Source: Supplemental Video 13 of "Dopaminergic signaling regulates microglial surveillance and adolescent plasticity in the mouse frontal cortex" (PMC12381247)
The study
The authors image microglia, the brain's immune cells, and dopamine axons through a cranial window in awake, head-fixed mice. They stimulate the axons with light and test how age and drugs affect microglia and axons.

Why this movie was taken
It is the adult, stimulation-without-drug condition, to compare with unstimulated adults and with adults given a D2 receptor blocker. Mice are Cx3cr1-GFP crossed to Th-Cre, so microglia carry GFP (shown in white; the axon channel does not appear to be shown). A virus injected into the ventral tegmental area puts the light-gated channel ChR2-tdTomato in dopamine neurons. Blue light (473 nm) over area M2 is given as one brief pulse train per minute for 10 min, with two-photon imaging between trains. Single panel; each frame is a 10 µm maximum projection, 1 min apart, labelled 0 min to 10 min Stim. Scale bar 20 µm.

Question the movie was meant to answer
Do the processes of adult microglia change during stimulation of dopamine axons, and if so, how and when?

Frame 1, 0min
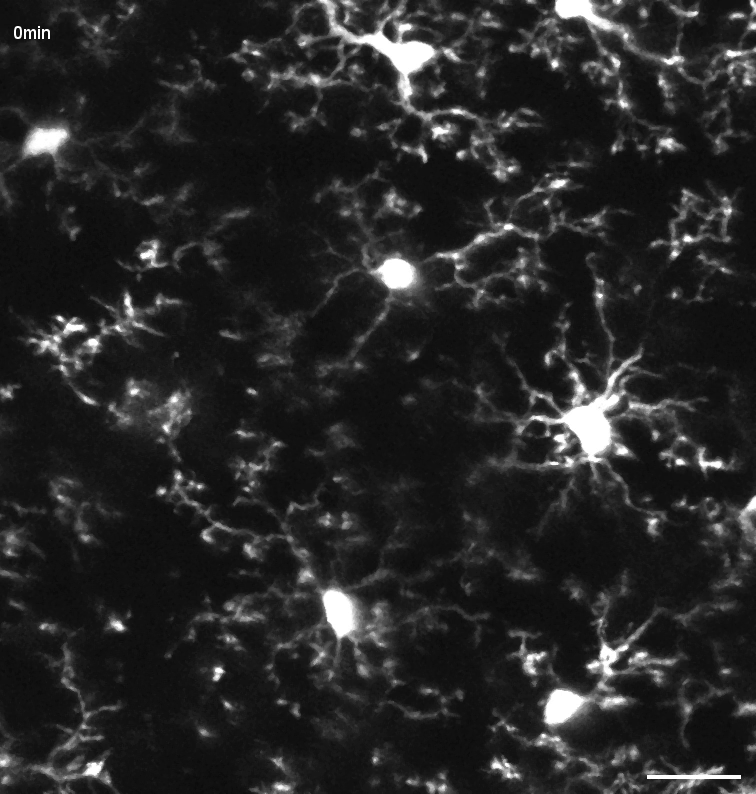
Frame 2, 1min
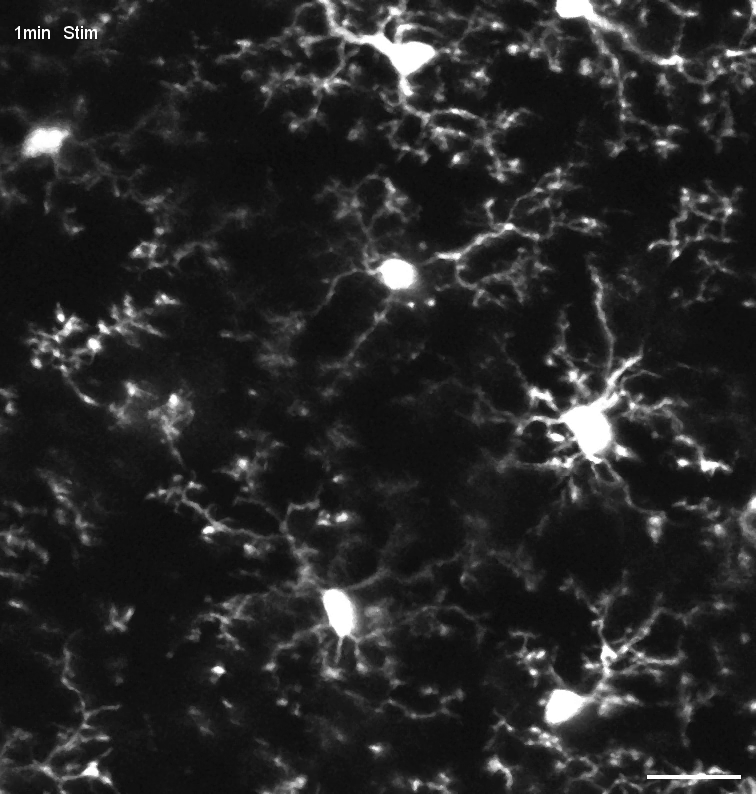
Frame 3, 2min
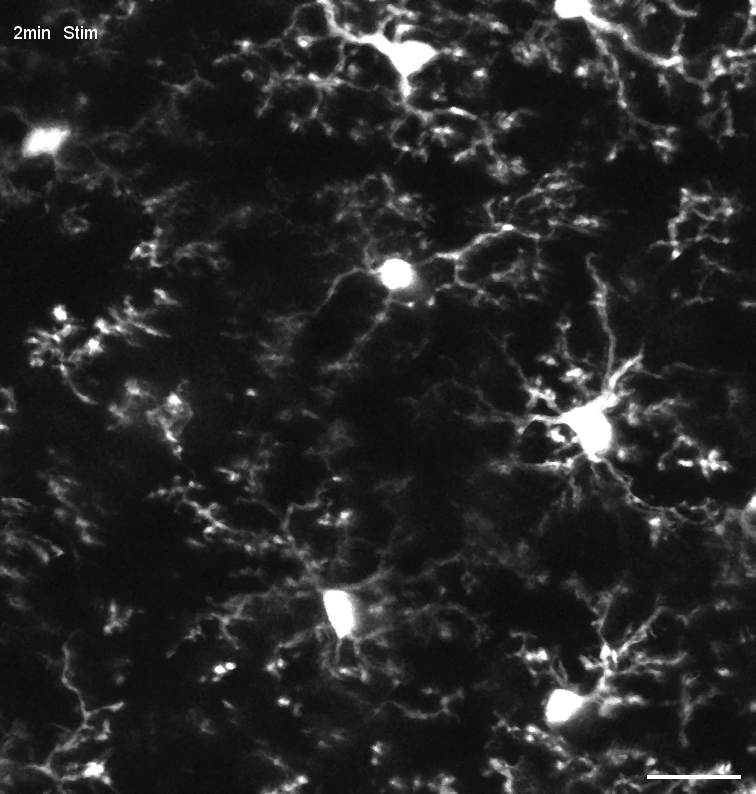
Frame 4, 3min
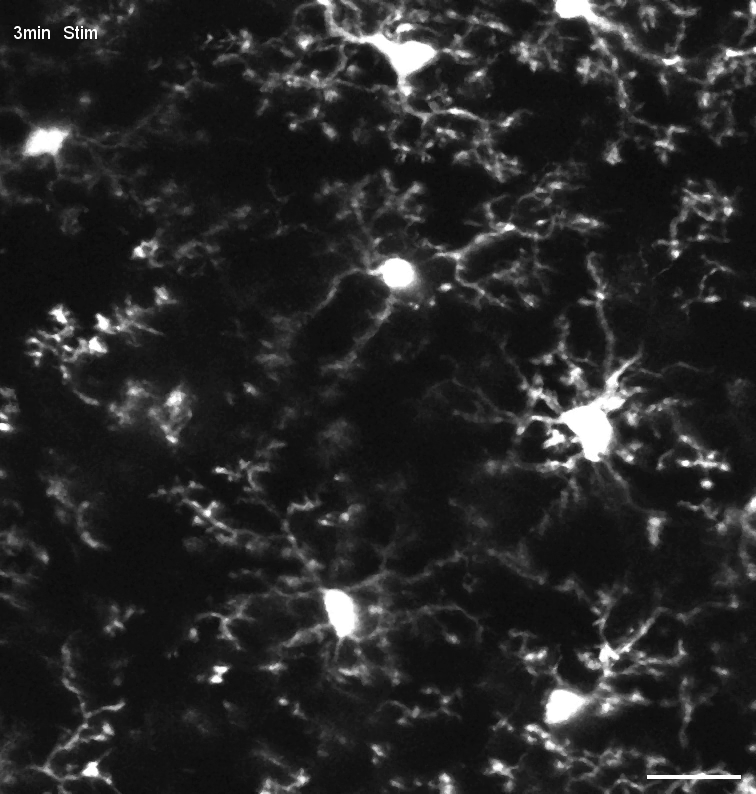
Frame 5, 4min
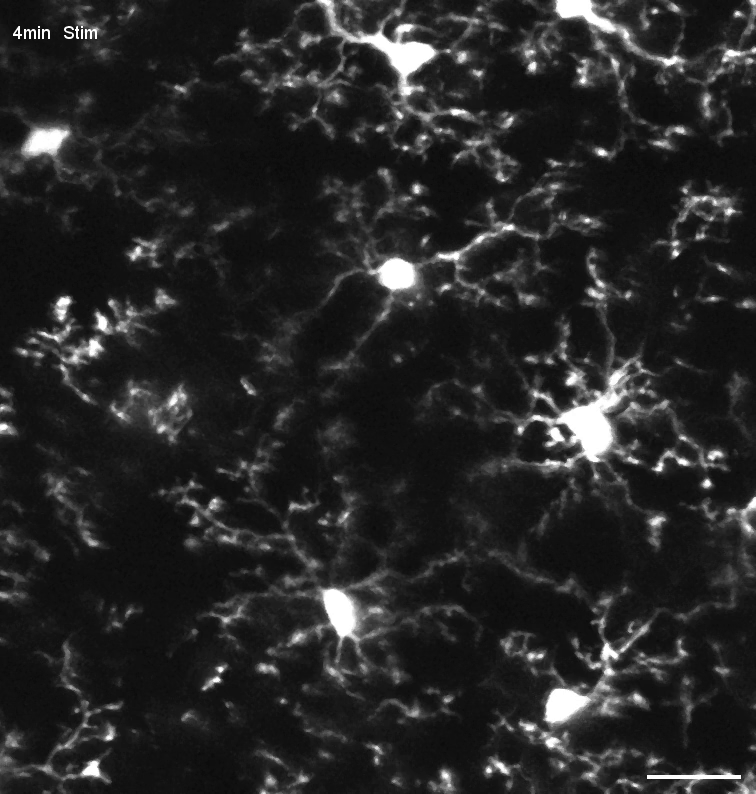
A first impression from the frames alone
A persistent cluster of bulbs and loops against the soma rearranges from open arcs into compact bright bulbs. Seen: small arcs and bulbs enclose tiny dark spaces next to the soma from the start. The cluster looks lobed at 4-7 min and ring-like at 8 min, and is condensed into a few very bright bulbs at 9-10 min, without leaving its place. Established: microglia form phagocytic cups and ball-and-chain buds on branches near the soma. Inference: an open loop that closes into a compact bulb could be a cup closing on a target or membrane being drawn into the soma. Ordinary crowded twigs seen in projection remain possible.

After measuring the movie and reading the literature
Knobby twigs beside a microglial body keep reshaping
One knot of microglial twigs beside one cell body changes shape from minute to minute, but it opens as well as closes and does not visibly move into the cell body, so it gives no sign of a mouth closing on something and is most simply ordinary probing.

What would decide this cannot be done here: there are no single planes, no target or lysosome label, and only 10 minutes. Mechanism is therefore untested, and this is one pocket beside one cell.

The cluster is real. It occupies the dark pocket left of the soma in 11 of 11 frames, lobed at 4-7 min, ring-like at 8 min, with two bright bulbs at 9-10 min. Drift is under 1 px across the field, intensity is steady and no main frames repeat.

The proposed one-way closing is not there. Although the cluster does compact from 8 to 10 min, its largest piece was already compact at 1-2 min and then opened (solidity 0.93, falling to 0.55, then 0.94), giving an open-compact-open-compact sequence. The largest bright piece ends about 2.8 µm farther from the soma than at 1-2 min, though bulb identity is uncertain. The ring hole is about 1 µm² or less, in one frame; a larger gap between separate structures opens and closes; no hole is enclosed at the highest threshold in any frame. The reader's refuting condition, reopening with no enclosed target, is largely met. Separation by depth remains untested.

Comparison cuts both ways. Pixel turnover is not extreme: 4/19, 2/12, 1/15 and 4/15 non-overlapping patches of the same movie changed as much. Shape switching, however, is uncommon in this field (open-to-compact 0/19, 1/12, 1/15, 1/15) and commoner in the unstimulated adult (2/11, 2/12, 2/10, 3/7). So it does not need stimulation, but this pocket is lively for its own field. A near-soma lean towards compaction in overlapping boxes was not upheld without overlap, on only 3-4 boxes per grid. By eye, one chosen soma in each of three other movies shows bulbs and hooks; one of these movies appears to repeat stack content. A narrowing lower process leaves some focus change possible.

The paper measures field-wide volume and surveillance. This field appears in Fig. 6c as a collapsed projection. Text, supplementary legends read and the review file describe no cups or perisomatic bulbs; some figure images were not opened. The nearest opened paper, PMC7250868, shows cups lasting minutes, including in control spinal microglia, though it calls club endings atypical in vivo.

I commit to ordinary surveillance by crowded twigs in projection (about 80%), focus change second (13%), a brief cup at about 5%. Interest is low.

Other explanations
1. Brief or failed phagocytic cup, about 5%. For: hooked and ring-like shapes, compaction from 8 to 10 min, uncommon switching for this field; short-lived cups are documented. Against: 0 of 11 frames with a hole closed at threshold 130, reopening, no target channel.
2. Membrane or bulb drawn into the soma, about 2%. For: one small bulb touches the soma edge at 5-7 min. Against: the largest bright component ends about 2.8 µm farther out; identity is uncertain.
3. Focus or z-registration change bringing different twigs into the slab, about 13% as main cause. For: the lower process narrows from 6-10 px to 4-5 px after 5 min. Against: stable soma and main processes, steady field intensity, smooth correlation decay.
4. Effect of dopamine-axon stimulation: untestable from one pocket and a separate question from the shapes. Local bright area rises to 8 min, opposite to the reported retraction; similar switching occurs without stimulation.

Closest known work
Nearest: PMC7250868 (opened), two-photon of Cx3cr1-GFP spinal slices. Same: cups from soma or processes, one forming and retracting in about 4 min, control microglia averaging 3.13 cups per 30 min, and club-like endings that form and dissolve. Differs: spinal slice, injury comparison, claw-like cups and phagosomes followed. The authors say club endings are not typical of surveying microglia in vivo, which weakens that part of the match.
PMC7982483 (review, opened): bulbous tips in several systems and cups near the soma in degenerating retina.
PMC4717304 (review, opened): continual extension and retraction, and activity-related bulbous endings.
PMC4881984 (opened): ball-and-chain engulfment requires a closed 3-D pouch around an apoptotic cell, not testable here.
PMC2970556, PMC6513965 (search abstracts only): motile surveying processes in cortex in vivo.
Left as new: nothing beyond one more adult-cortex example of short-lived bulbs and hooks near a soma.

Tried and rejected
Lateral drift, bleaching and repeated main frames were rejected. Saturation means 'very bright' is not quantitative. The first patch comparison masked somata poorly; its replacement used overlapping boxes and was replaced by non-overlapping grids. The four grids in a check are shifted copies, so they are not independent of one another. My earlier statement that the pocket is unexceptional was narrowed: that holds for pixel turnover, not for shape switching in its own field. Supp. Video 1: frames labelled 5 and 10 min are unusually alike (whole-field r=0.936, median block 0.92 v 0.48 for 4 v 5 min), and the 0 and 9 min crops look alike. This suggests repeated or reused stack content; cause unknown. Its timing is not relied on and Supp. Video 12 is the main control.

